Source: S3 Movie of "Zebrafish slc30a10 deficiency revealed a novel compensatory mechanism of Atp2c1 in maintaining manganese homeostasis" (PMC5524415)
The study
The authors made zebrafish lines with CRISPR/Cas9 mutations in slc30a10, the counterpart of a human manganese transporter gene linked to an inherited disorder with movement problems. They examine manganese levels, behaviour, brain, liver and blood in mutant and wild-type fish, with and without added manganese.

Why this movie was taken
It is the wild-type half of a pair (the other half shows slc30a10 mutants) used to examine swimming and the escape response at 6 days post-fertilization. The text places it among the tests without added manganese, although the caption does not state this. Several embryos lie in one round well, seen through a stereo microscope. There is no fluorescent marker; the image shows the animals' natural appearance. In this test a soft tip is used to touch the tail; the blurred grey shape in the last frame may be the tool or its shadow, but it is not labelled. No clock or scale bar is visible and the frame interval is not given; many of the file's frames are repeats.

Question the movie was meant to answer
How do wild-type embryos at this age move, and what do they do, if anything, when touched on the tail?

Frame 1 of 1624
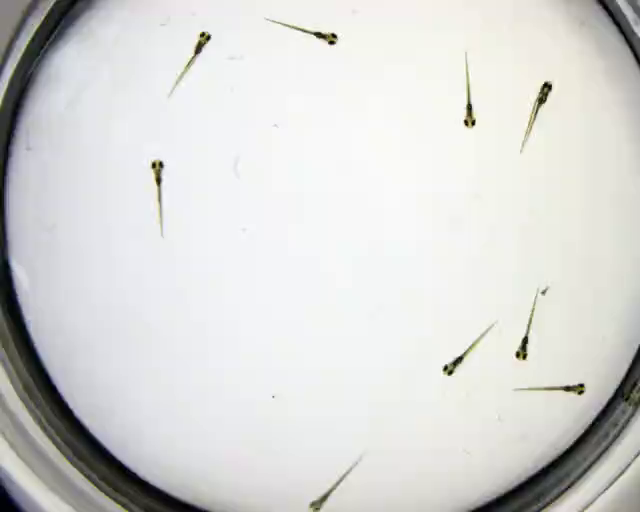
These are wild-type zebrafish at 6 days post-fertilization, free-swimming larvae whose senses, hindbrain, spinal cord and trunk muscle already work as one locomotor circuit. From other work, fish this age swim in short bouts separated by pauses: spinal circuits drive left and right muscle alternately, sending bends down the tail, while the inner ear and hindbrain hold posture and the gas-filled swim bladder offsets body weight. A touch on the tail excites sensory neurons in the skin, which recruit spinal circuits and, often, hindbrain reticulospinal cells such as the Mauthner neurons, producing a fast bend or forward dash within milliseconds. The test asks whether this chain is intact, giving a baseline for mutants lacking Slc30a10, a manganese exporter whose loss may disturb motor control.

For now the larvae appear to be between bouts. All nine visible fish hold their trunks and tails nearly straight, with no swimming bend or escape C-shape, though one frame cannot exclude gliding. Most show both pigmented eyes symmetrically from above, so they are probably balanced upright; one near the well's edge looks darker along the trunk and may be rolled. They are dispersed with no shared heading, and no tool is visible, so this is the apparently unstimulated state.

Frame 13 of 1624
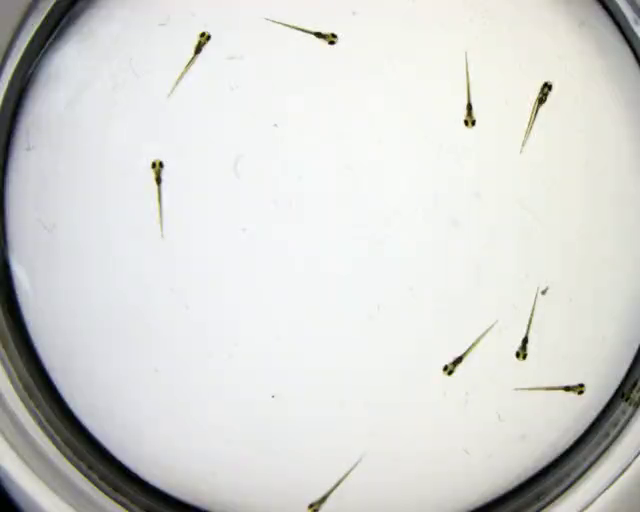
All nine larvae stay at rest: each keeps the same place, heading and straight tail through this interval, with no swimming bend, turn or escape. This makes the gliding left open in the first note unlikely, although repeated frames mean that little real time may have passed.

A pause like this is probably the gap between bouts, when the spinal swimming circuits are not driving trunk muscle strongly enough to bend the body. The fish show no measurable drift, so they are probably near neutral buoyancy or resting on the well floor, which a view from above cannot separate. The darker, possibly rolled larva also keeps its pose, so there is no sign of it righting itself. No tool is visible, so this stillness is still unstimulated behaviour and does not yet test the touch response.

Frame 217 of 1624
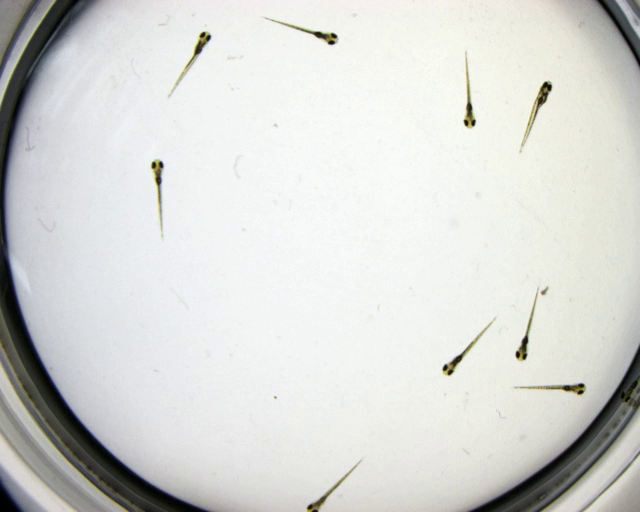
All nine larvae remain between bouts: none changes place or heading, and no trunk bends at any sampled moment, so the spinal circuits are probably still not driving a swim cycle. A very short bout that returned a fish exactly to its starting pose could be missed, but bouts normally displace the animal. The pause now spans about 200 more file frames, though with repeated frames its real length is unknown. In other work, wild-type larvae at this age often rest for a second or more between spontaneous bouts, so this stillness alone does not suggest a motor defect.

The larva near the well's edge also stays tilted or rolled, with its trunk pigment more exposed and its eyes less symmetrical than its neighbours'. It may have a poorly inflated swim bladder or be resting against the floor; this view cannot distinguish these. No tool has appeared, so the touch pathway remains untested.

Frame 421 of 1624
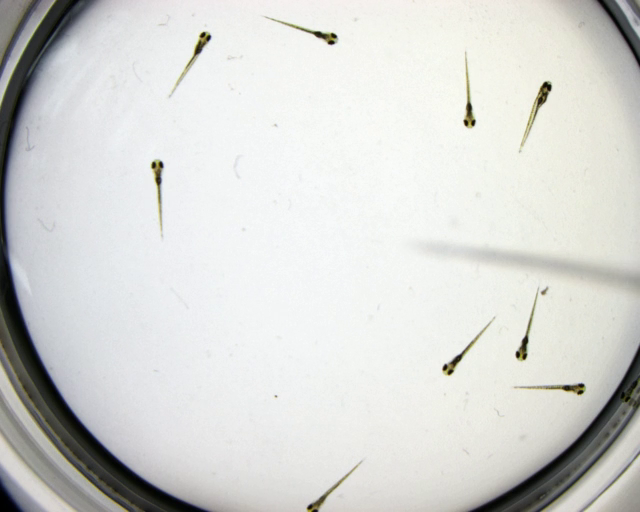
All nine clearly visible larvae stay at rest, even as a blurred, tapering shape, probably the touch tool or its shadow, comes to lie over the space beyond the tails of two clustered fish. It appears only at the end of the interval, and no larva shows a C-bend, turn or displacement, including the one whose tail tip points toward it. The blur suggests it is well above or below the focal plane of the fish, so there is no evidence of contact and the skin's touch neurons have probably not been excited.

From other work, larvae this age can also startle to looming shapes through the retina and optic tectum, or to water jets through the lateral line and ear. Here any such input was apparently too weak to trigger a bout, or a response had not yet begun.

One correction: an eye-like pigmented shape at the well wall may be a tenth larva or a reflection, so nine is a minimum count.

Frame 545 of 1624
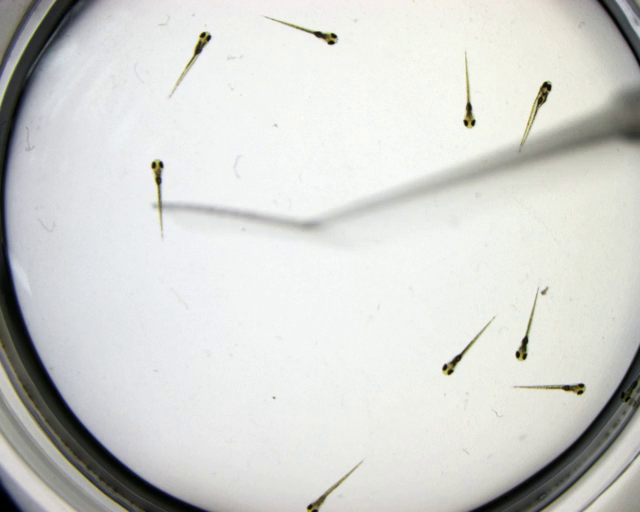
The resting larvae still hold their swim circuits below the level that bends the body, even while the tool sweeps over the well and its fine tip comes to overlie the mid-tail of one fish. That larva keeps a straight tail and unchanged heading, with no C-bend or forward dash. The tip has sharpened on its approach, so it is probably descending toward the larva's depth. Overlap seen from above does not prove contact, so the skin's touch neurons may not have been excited yet. Because an escape normally starts within milliseconds of an effective touch, either contact has not happened or this frame catches the instant before the response.

The other larvae also stay put, including the tilted one whose tail tip lies beneath the blurred shaft. The passing shape and any water movement therefore triggered no visible startle, perhaps because the approach was slow or too weak for the visual and lateral-line pathways. The jointed, tapering form now shows that this is the tool itself.

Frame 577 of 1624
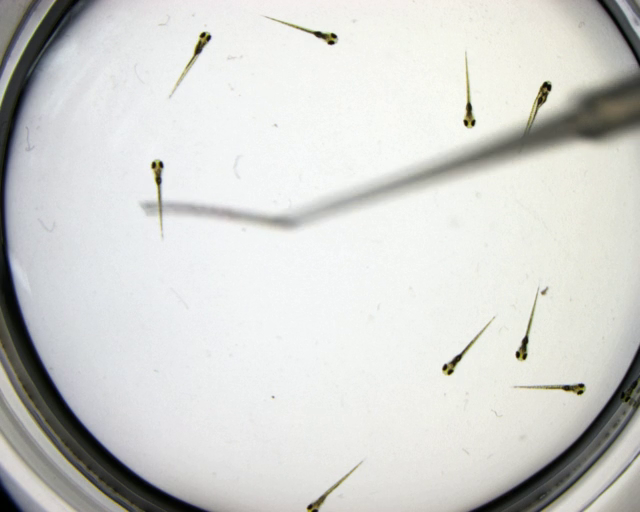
The wild-type larvae remain between bouts while the tool hovers over the chosen fish: its tail stays straight and its head holds the same place and heading, with no C-bend or forward dash, as the tip slides slightly past the tail. This persistent overlap weakens the earlier idea that we had caught the instant before an escape, although repeated frames may shorten the real delay. The tip probably remains above the fish, since it sharpens only partly and then blurs again, through lifting or motion. Without clear contact, the lack of response cannot be read as failed touch sensing in the skin or as a failed hindbrain or spinal escape circuit. A weak touch below threshold is also possible.

The tilted larva also stays still as the shaft covers more of its tail, and no neighbour bends or moves. Shadow and water movement therefore still evoke no visible startle, perhaps because the tool moves too slowly.

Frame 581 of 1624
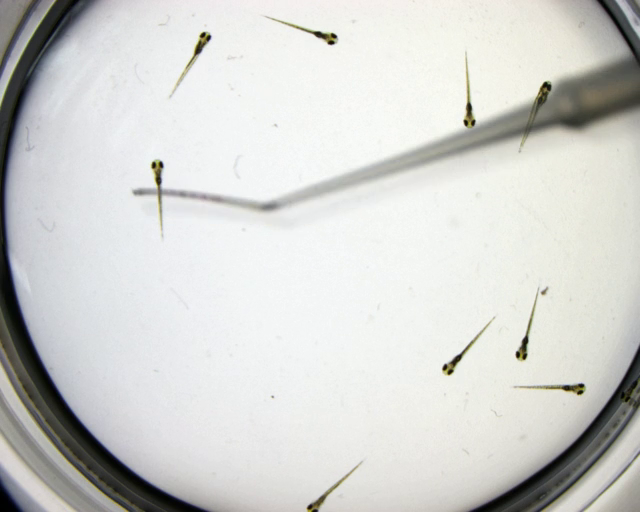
The wild-type larvae still show no escape, even though the tool now reaches roughly the depth of the targeted fish. Its tip has come into near focus and crosses the front part of that larva's tail, just behind the abdomen. The fish keeps its place and heading, with no C-bend or forward dash. Contact is now more plausible but still unproven, since a small vertical gap is invisible from above. The skin's touch neurons may therefore be unexcited, or lightly touched below the threshold that would recruit hindbrain escape cells and spinal motor circuits. A response could also begin just after this frame.

The tilted larva's whole tail is now visible against the shaft. It is straight and keeps its earlier pose, so the large moving shaft has not triggered a visible startle there or in its neighbours. The refocused tip also makes the lifting considered in the last note less likely than a continued approach.

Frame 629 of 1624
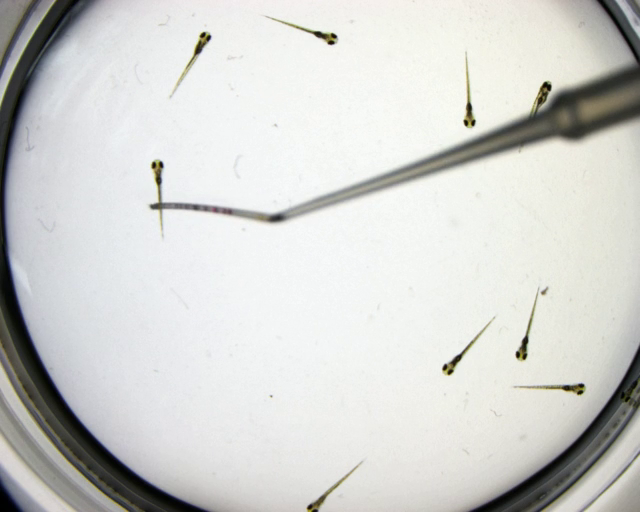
The targeted larva still does not fire an escape as the tool settles to about its own depth. The tip moves tailward from just behind the abdomen to about mid-tail and comes into its sharpest focus yet, while the fish keeps its heading and place with no C-bend or dash. In the last note I placed the tool at this depth too early, since it has sharpened further since then.

The tail is not pushed aside as the tip shifts along it, which argues against firm contact. Most likely a thin layer of water still separates them, or any touch is too light for the skin's sensory neurons to recruit spinal and hindbrain escape cells. The well-focused tip also makes the next small movement a likely true test of the touch pathway.

The neighbours stay between bouts too, including the tilted larva, whose mid-tail is again hidden by the shaft, so slow tool movement remains an ineffective startle stimulus here.

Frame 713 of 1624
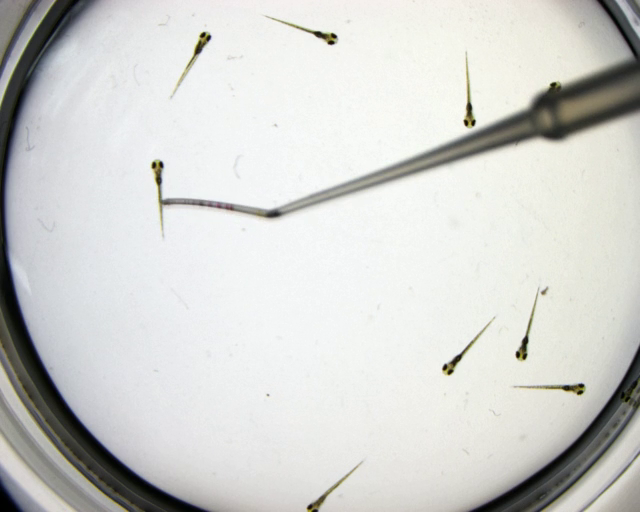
The targeted larva still launches no escape, although the tip has drawn back across its tail and now lies against or just beside the flank, a little behind the abdomen. The tail was not dragged along, so the tip was probably still slightly above it in the last note, rather than fully at its depth. From this new side position, a small push could indent the skin and excite the touch neurons. So far the tail stays straight and the head fixed, so any contact is probably absent or below threshold.

The tilted larva is the first to move: it pivots by roughly 10 degrees and then holds the new pose. Its head swings about a head's width farther from the targeted fish while its tail tip, showing beyond the shaft, swings the opposite way, so the body really turned and light bending around the tool cannot explain it. Two poses blend in one image, so the turn was quick, probably one brief bend driven by hindbrain and spinal circuits. The shaft hides the trunk, so any roll is unresolved, and the turn may be spontaneous, a correction of its tilt, or a reaction to the shaft or the water it moves. It does not swim away, and the other neighbours stay at rest.

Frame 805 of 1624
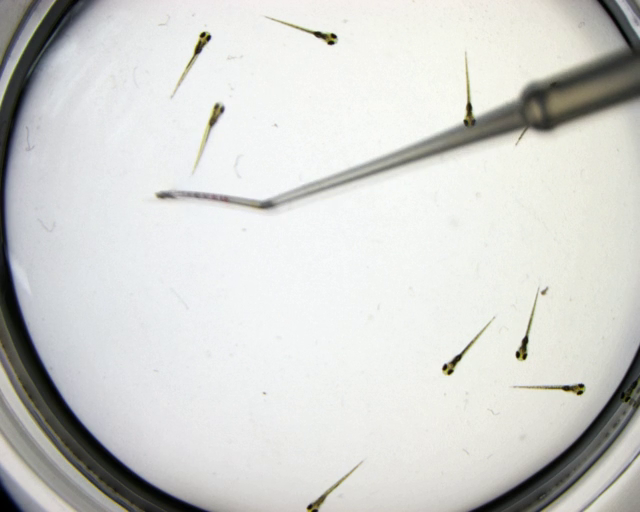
The targeted larva now fires its escape, showing that its touch-to-swim chain works. It stayed still while the tip lay against or beside its flank, drew off to leave a narrow gap, and came back to the flank; launch followed only as the tip advanced across the tail. At that moment a single image holds both a faint copy of the resting fish and a curved smear beside its head, so launch was fast compared with the sampling. The fish then lies straight about one body length away, forward and on the tool's side, its heading turned about 25 degrees that way.

Contact probably excited touch neurons in the tail skin, which recruited spinal swim circuits and perhaps hindbrain reticulospinal cells. The curved smear suggests a strong trunk bend, but its first direction, and so any Mauthner involvement, is unresolved. The fish stops almost at once, as a brief bout would.

Launch on the advance, rather than while the tip rested beside the flank, suggests that the earlier stillness reflects missing or very light contact; these two cannot be separated from above. The neighbours stay put, so the response is confined to the touched fish.

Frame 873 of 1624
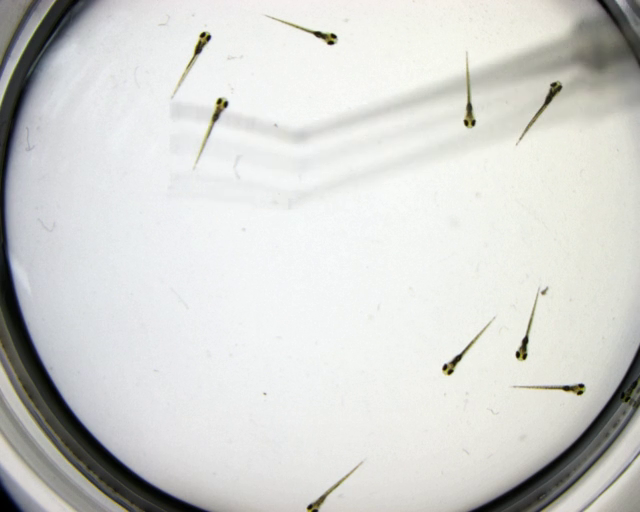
The touched larva has finished its escape and settled into a new pause, so its motor circuit switches off as cleanly as it switched on. It creeps forward by less than a tenth of a body length with a straight tail and no renewed bend. This is probably residual glide or drift, perhaps helped by water stirred by the tool, and it slightly qualifies the earlier note that the fish stopped almost at once. Hindbrain and spinal swim drive has apparently ended, leaving water drag to slow the body.

The tip first rests sharply focused behind the tail, then lifts, and its blurred image crosses the fish without evoking a second bout. That supports contact, rather than sight of the tool or water motion, as the effective trigger, although reduced responsiveness after an escape is possible.

The tilted larva is uncovered and has largely righted itself. It lies straight on a heading about 11 degrees from its original one, an eye now shows on each side of the head, and the flank and belly that were exposed before are turned out of view. Its earlier pivot therefore went with a roll toward dorsal-up. In other work, 6-day larvae correct a roll by swimming or by a slight vestibular body bend near the swim bladder (PMC10006170), so a postural reflex is a likely cause here. The other neighbours remain at rest.

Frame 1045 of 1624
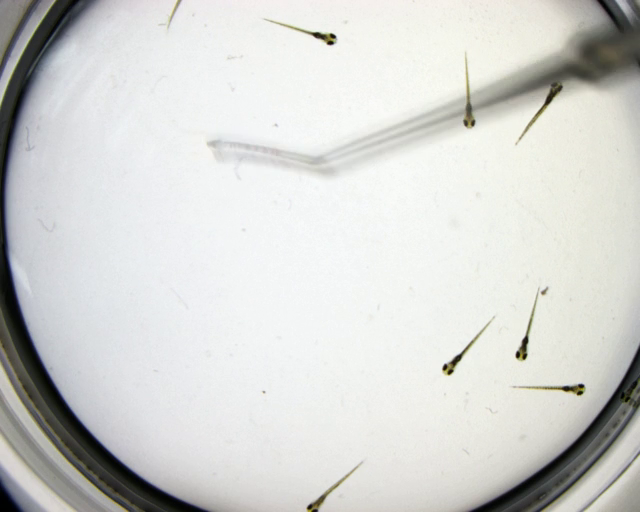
The larva that escaped earlier fires a second, longer escape, and this time the resting fish just ahead of it bolts too. The tip passes over the touched larva's head without effect, then settles beside its flank behind the abdomen. As the tip advances across the tail, faint copies of both resting fish share one image with curved smears leading forward, so both launches fall within the same brief window. One faint smear runs from beside the touched fish's head to the tail tip of the fish ahead. Afterward one tail remains at the edge of view, gliding out by about a third of a body length as it slows, and the other fish has gone. The touched fish therefore travelled close to two body lengths or more, whichever one it is.

This repeat weakens the reduced-responsiveness alternative: touch neurons and spinal, perhaps hindbrain, circuits can soon be recruited again. The smear reaching the other's tail suggests that the touched fish left first and that its body or wake set off the second, through skin, lateral line or ear, but blended images cannot prove the order. Distant neighbours stay put, including under the lifting shaft, so the trigger remains local.

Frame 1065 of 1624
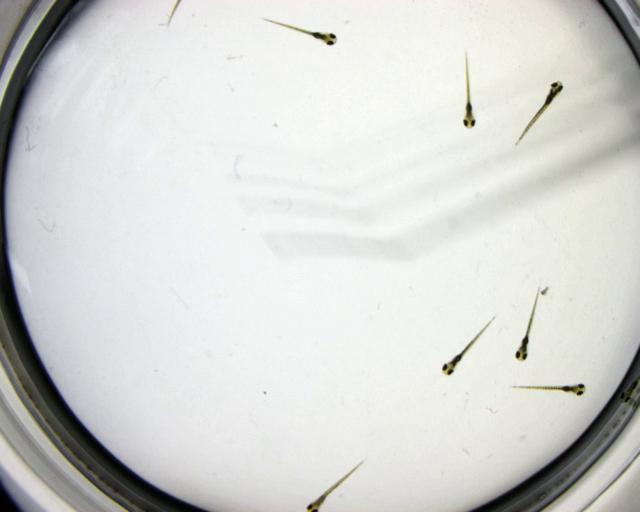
All the larvae in view stay between bouts while the tool withdraws, so their swim circuits are again below the drive needed to bend the trunk. The shaft passes over the upright larva and the once-tilted one beside it, blurring as it probably lifts away, yet both keep the same heading and straight tail. The escaped fish whose tail remains at the edge of view barely shifts and shows no new bend, so its bout has probably ended; the other is still out of sight.

This second quiet withdrawal strengthens the view that a moving shadow or slow water movement is a poor trigger here, whereas close tail stimulation is effective.

One caution on the earlier escapes: several tool positions now overlap in one image, showing that the movie blends successive moments. The faint fish copies therefore still fit rapid launches, but set a looser limit on their speed and on how nearly together the two fish left.

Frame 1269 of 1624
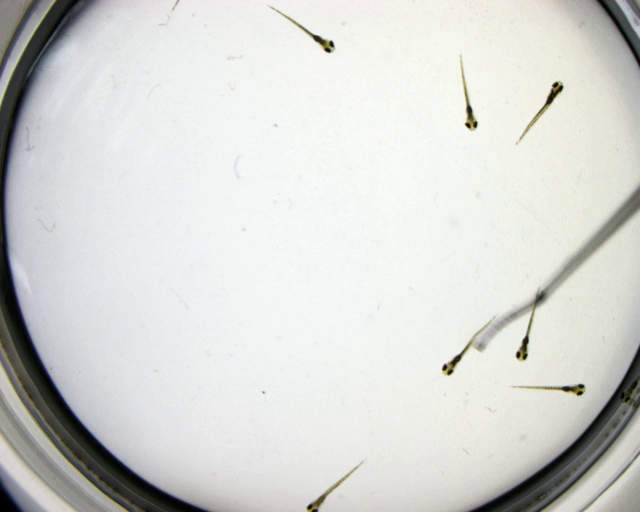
Two larvae away from the tool now make small turns that look spontaneous. The upright larva bends its tail and swings about 12 degrees, then relaxes to a net turn of about 8. Later the fish that had rested beside the bolting pair turns by nearly 20. It was caught with its tail curved and faint head copies blended into one image, then lay straight on its new heading. Both barely advance, so their hindbrain and spinal circuits probably produced one brief, one-sided bend, as in the routine turns known from other work. Water stirred by the tool could have contributed, but the fish closest to it stay put, which makes that less likely. The once-tilted larva near the well's edge also stays at rest in its more upright posture.

The new target holds its place while the tip settles beside its flank, then crosses its tail to the other side. Crossing alone is therefore not enough to trigger escape, probably because the tip passes above the skin or touches too lightly. Its tail then looks kinked away from the tip although the tail end stays where it was. A light push is possible, but a push should also carry the free end, so light bending at water curved around the tip fits better.

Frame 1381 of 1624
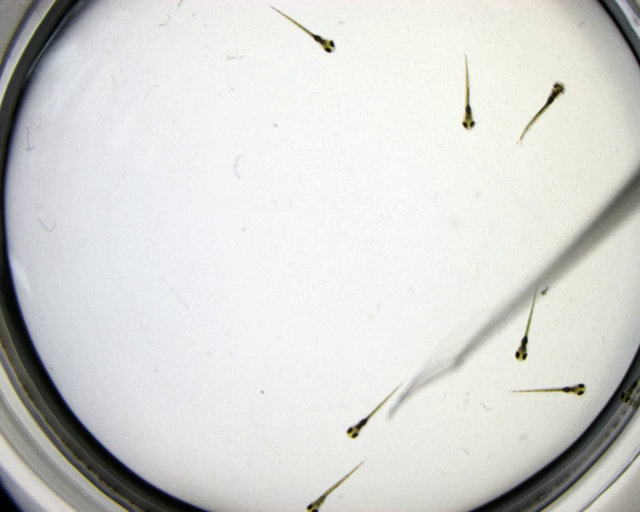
The newly targeted larva fires a touch escape, so the touch-to-swim chain responds again, in a fish that had not moved before. It stays still while the tip sharpens beside its flank, just behind the abdomen, and its tail looks straight again once the tip stands clear. The tip's return onto the tail then coincides with the fish's disappearance from that spot and a faint, curve-tailed image ahead. It comes to rest about one and a half body lengths forward, slightly away from the tool's side, on nearly its original heading. Alternating bends probably cancelled any initial turn, though the first bend is not captured. Skin touch neurons probably triggered this brief spinal swim, with or without Mauthner cells.

The fish then only creeps, and the blurred, following tool evokes no second bout. Its two nearest neighbours stay put.

Farther off, the upright larva turns back by about 8 degrees in two small steps, almost restoring its original heading. The once-tilted larva near the well's edge ends with its tail tip hooked and its head just starting to swing, so it is probably beginning a turn of its own. These movements still look spontaneous.

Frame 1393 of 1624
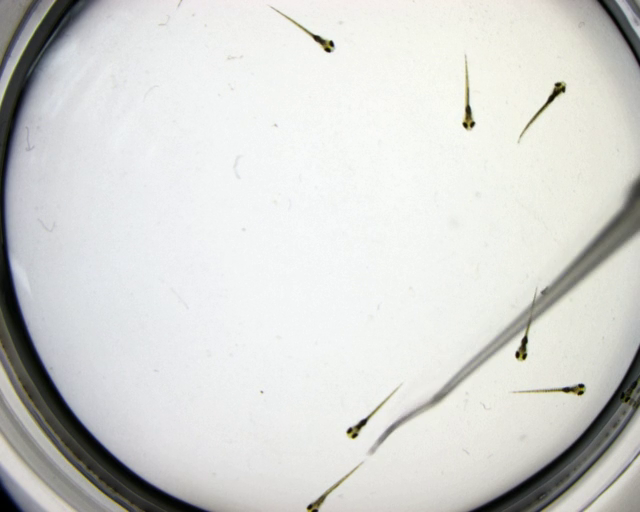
The larvae near the tool remain between bouts, with their swim drive below the level that bends the body, as the tip moves past one fish toward the tail of the larva at the edge of view. The tip comes into better focus, so it has probably descended again, but it appears to stop just short of that larva's tail tip. The larva keeps a straight tail and the same place, which fits the touch neurons not yet being excited and says nothing about a failed response. The fish just passed also stays at rest, as does the neighbour whose tail now lies beneath the shaft. This is further evidence that nearby movement and shadow are weak triggers here.

The once-tilted larva, whose tail tip was hooked, continues its slow pivot: its heading swings another 2 degrees or so while the tail stays gently curved. A change this small and gradual suggests weak one-sided muscle drive, as in a slow turn or a postural bend, rather than a full swim bout. It is far from the tip, so the movement is probably spontaneous.

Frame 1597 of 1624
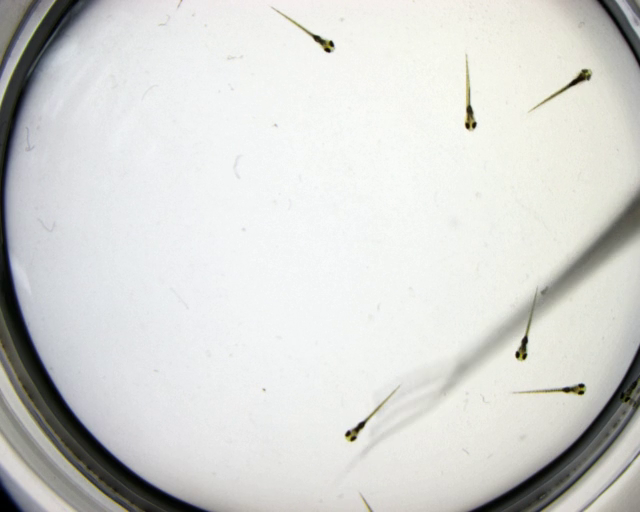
The larva at the edge of view fires another escape, so close tail stimulation again recruits the swim circuit. It holds still while the tip reaches its tail, slides along it and sharpens beside the trunk. Meanwhile its tail is seen as a ring around the tip and then as an S-shaped bow beside it, for many frames without a bout. The tail end hardly shifts, and the bow shrinks when the tip moves toward it, so light bending at water curved around the tip probably explains this better than a push, and contact is still unproven. A touch too light to recruit the circuit remains possible. Launch comes as the tip presses in again: a faint copy of the fish and a curved smear share one image, and it is gone. Its first bend is unresolved. A straight tail soon appears at the edge close by, on a heading about 80 degrees different, probably this fish after a turn, and drifts tailward by about a fifth of a body length.

The nearest neighbour stays put through the launch and only slips slightly as the tool lifts, without a bend, probably carried by moving water. The upright larva and the clustered pair remain at rest.

The once-tilted larva near the well's edge completes a slow turn of nearly 20 degrees and glides forward by about a quarter of a body length. Its eyes now look nearly symmetrical, so this spontaneous turn also leaves it closer to upright.

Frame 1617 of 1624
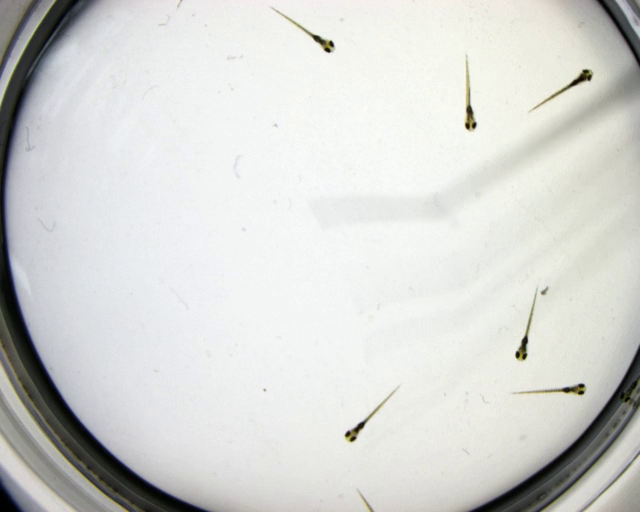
All the larvae in view remain between bouts as the tool lifts away and sweeps back across the well, so swim drive again stays below the level that bends the trunk. The upright larva and the fish nearest the tool's last target keep straight tails and unchanged headings, and the once-tilted larva near the well's edge has finished its slow turn and lies straight and nearly upright. The tail at the edge of view slips by only a few percent of a body length, tailward and without a bend, which fits passive drift in stirred water better than forward glide.

This quiet withdrawal again indicates that the tool's shadow and slow water movement are weak triggers. Across the movie, these wild-type fish rest for long stretches, make occasional small turns, and launch brief escapes when the tip moves close against the tail or flank. The touch-to-swim chain therefore appears intact, although contact, first bends and Mauthner involvement remain unresolved.

